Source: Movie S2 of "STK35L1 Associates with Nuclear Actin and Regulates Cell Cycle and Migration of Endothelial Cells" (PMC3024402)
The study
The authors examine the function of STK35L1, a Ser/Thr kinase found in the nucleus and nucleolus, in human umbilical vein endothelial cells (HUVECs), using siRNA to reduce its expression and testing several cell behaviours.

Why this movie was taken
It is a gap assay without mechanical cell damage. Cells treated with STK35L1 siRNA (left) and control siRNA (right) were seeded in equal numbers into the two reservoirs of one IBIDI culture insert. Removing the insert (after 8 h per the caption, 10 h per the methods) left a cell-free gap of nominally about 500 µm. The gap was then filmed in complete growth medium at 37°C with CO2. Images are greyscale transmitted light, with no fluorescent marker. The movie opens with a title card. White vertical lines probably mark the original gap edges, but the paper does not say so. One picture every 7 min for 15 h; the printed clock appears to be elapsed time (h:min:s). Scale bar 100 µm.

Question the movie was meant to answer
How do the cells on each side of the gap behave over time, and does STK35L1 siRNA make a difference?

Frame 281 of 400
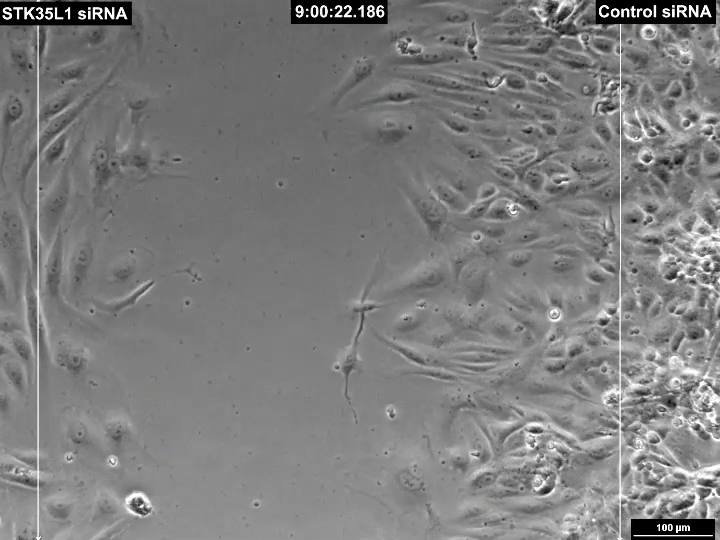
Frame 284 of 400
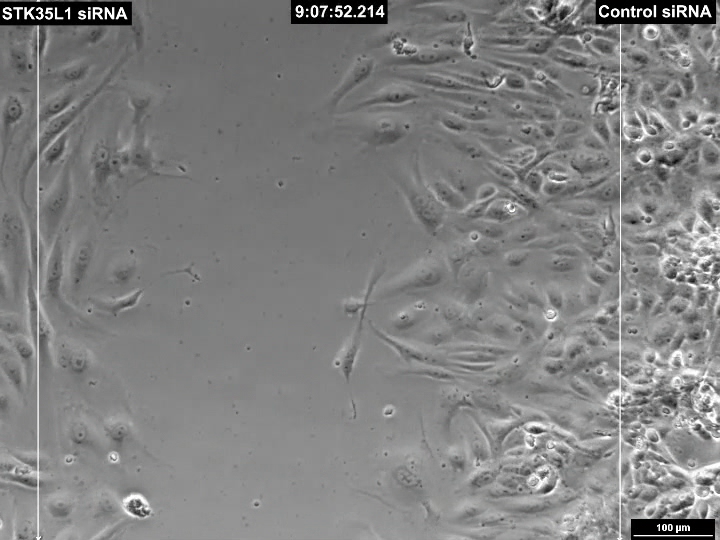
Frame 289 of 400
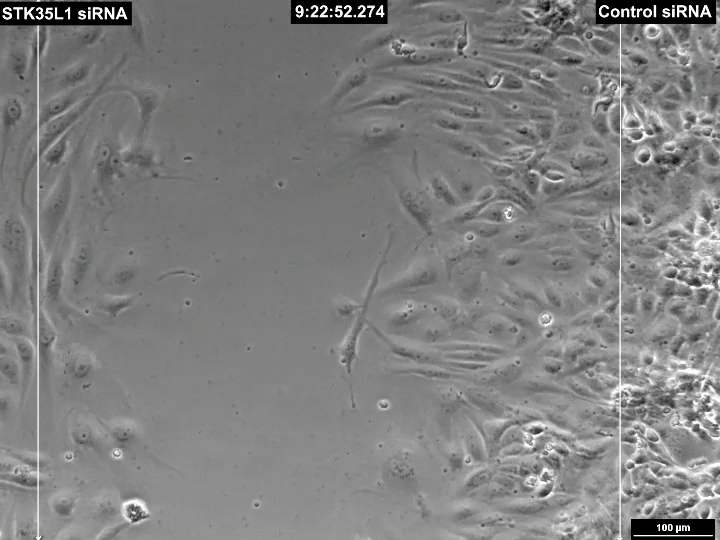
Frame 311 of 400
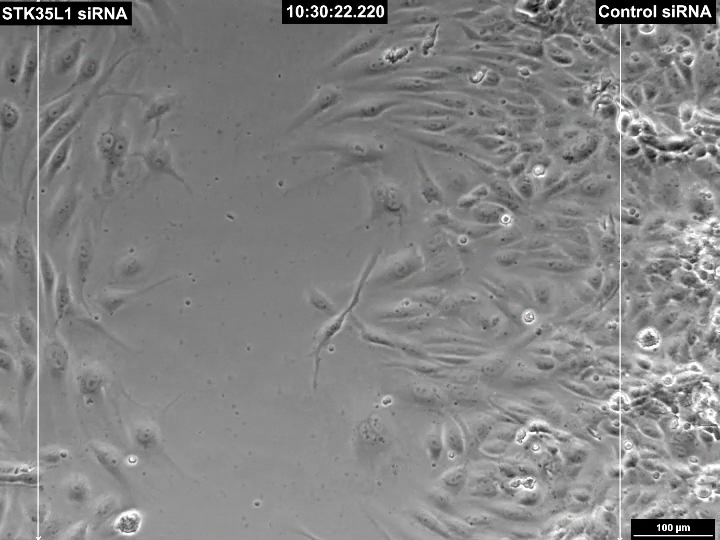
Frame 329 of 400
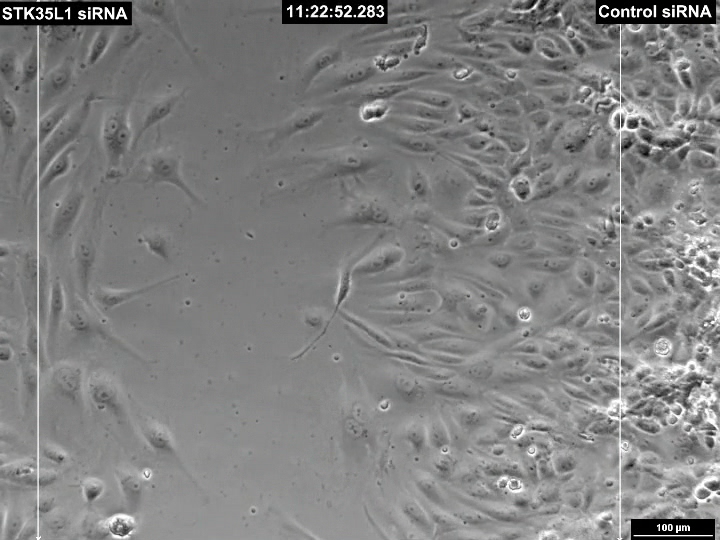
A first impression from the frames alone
A stranded leading-process piece keeps its place, remodels, grows back and rejoins its cell before being lost again. Seen: near 9:00 the neck parts or thins out of sight. The tip stays put, loses its branches and becomes a smooth arc. The near end lengthens back toward the body, and a continuous process is present again by 9:45, only to be lost by about 12:30. Established: anucleate cytoplasmic fragments can stay motile, and retraction fibres can guide regrowth. Inference: either the piece was briefly an autonomous fragment that re-fused, or it never separated and cytoplasm refilled a thread too thin to see. Reversible rupture and repair of a leading process is unusual, and it could be one way that protrusion fails to become displacement.

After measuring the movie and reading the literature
Retracting cell's thin arm vanishes, then reappears
When one isolated endothelial cell pulled back, its thin front arm seemed to break off and rejoin within an hour, but one control cell in the same movie looked similar and the video lost faint detail just then, so a thread too thin to see is the likeliest, though unproven, explanation.

The deciding test, whether cytoplasm stays continuous across the gap, cannot be run on this unlabelled, compressed movie. What follows is one cell, one event.

A lone STK35L1-siRNA cell stretched into a spindle, then retracted. Its arm is continuous at 8:52. At 9:00 about 23 px (29 µm) of it becomes undetectable, leaving a forked tip; the gap reaches 33 px (42 µm) at 9:22. From 9:45 a thin process spans it again. Drift is under a pixel and sharpness steady.

Two details change. Only the far end is anchored: the piece's optical mass moves about 24 µm bodyward between 9:15 and 9:37, then outward again. And the process is not simply lost: from about 11:50 the body advances about 66 µm along the same line. Net, the cell regains roughly its earlier position.

Did it break? The one control cell examined shows a similar gap: joined at 9:00, split at 9:07, joined at 9:15, and perhaps split again at 9:22. Its gap is shorter and briefer, and its baseline signal is weak.

The recording also lost detail just then. Static specks of 1.5-4 grey levels all stay visible at 8:15-8:52; 14-57% of them vanish at 9:00-9:37, and nearly all are back by 9:52. Empty windows flatten over the same interval, along with an illumination flicker. So a faint tether could be hidden, and retraction fibres are only about 100 nm thick.

The same test limits that argument. Specks above 7 levels survive, and most specks of 4-7 levels do too, so an arm as strong as the later one would have been seen. Another siRNA cell's thin process stayed visible throughout. The neck truly thinned. A line filter for a residual thread is inconclusive, and averaging shows none.

I favour thinning and refilling without separation (about 80%), as inference. Scission with re-fusion remains at about 8-10%. With 1 siRNA and 1 control example, nothing ties it to STK35L1, and frequencies were not counted. Movie S1 shows a tail thinning without breaking, but has no siRNA.

The source paper, in what I read, reports poor migration and transient lamellipodia; Figure 6 follows no single process. The nearest paper opened describes retraction cycles in HUVEC-derived cells, and detached fragments only under drugs. Thin swelling fibres and return along a footprint are also published. I therefore score this as one more, ambiguous case of ordinary retraction and re-extension.

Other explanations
1. True scission, then the piece re-fuses with its parent. For: up to 42 µm undetected for about 37 min over six images; a neighbouring thin process stayed visible meanwhile. Against: similar appearance in the 1 control cell; faint specks also vanish in those images. No continuity test possible. About 10%.

2. True scission, then the cell grows over the abandoned piece without fusing. For: the later process lies on the same line. Against: visible extension comes from the piece toward the body first (73 to 35 px). About 7%.

3. Rejoining process belongs to another cell. For: a neighbour lies just above. Against: its nucleus stays near (125,275) during 9:00-10:00 and the process arrives at the spindle's body. About 2%.

4. Pure codec or focus artefact with no thinning. Against: the body's ridge really shortens from 62 to 12 px; sharpness is steady (Laplacian SD 5.55-6.03); strong specks persist. About 1%.

5. Specific effect of STK35L1 depletion (separate question, not a share of the above). 1 siRNA and 1 control example; no frequency. Cannot be tested here; no support.

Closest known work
Nearest, opened: PMC11378911. HUVEC-derived cells show minute-scale protrusion-retraction cycles; under nocodazole plus an SLK/LOK inhibitor, runaway protrusions can detach as fragments. Same: endothelial retraction, possible stranded pieces. Differs: drug-treated; no rejoining in the passages read. Left as new only if scission were proved: spontaneous detachment followed by rejoining.
PMC7617726 (opened): review; retraction fibres about 100 nm thick, tens of µm long, swell, pearl, break. Differs: no refilling of the parent process in the passages read.
PMC8257581 (opened): MDCK cells return over their own footprints. Same: going back along a line. Differs: cell type, micropatterned tracks.
PMC7407199 (opened): cells lacking WAVE complex become elongated with a single thin pseudopod. Differs: no break and rejoin in the passages read.
PMC10167995, PMC7255867 (not opened, abstracts only): severed C. elegans axons re-fuse.

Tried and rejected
Line filter for a thread: inconclusive (p 0.02-0.12; null from a different region with debris). Mean of three gap images: no clear line. First codec measure around the cell was confounded, since the arm itself adds texture; repeated in empty windows and on static specks. The speck test limits as well as supports the codec argument: strong specks survive. The control measurement is imperfect: its minimum ridge is only 4.2-5.2 even at 8:37-8:52 when the arm looks joined, so the 9:22 split (1.7, about 5 px, on flat blocks) is weak and the 9:07 split (17 px) is the main evidence. Drift and defocus rejected. 'Keeps its place' and 'lost again' rejected as worded. Searches for rejoining of spontaneously shed pieces found no match, limited to open titles and abstracts.

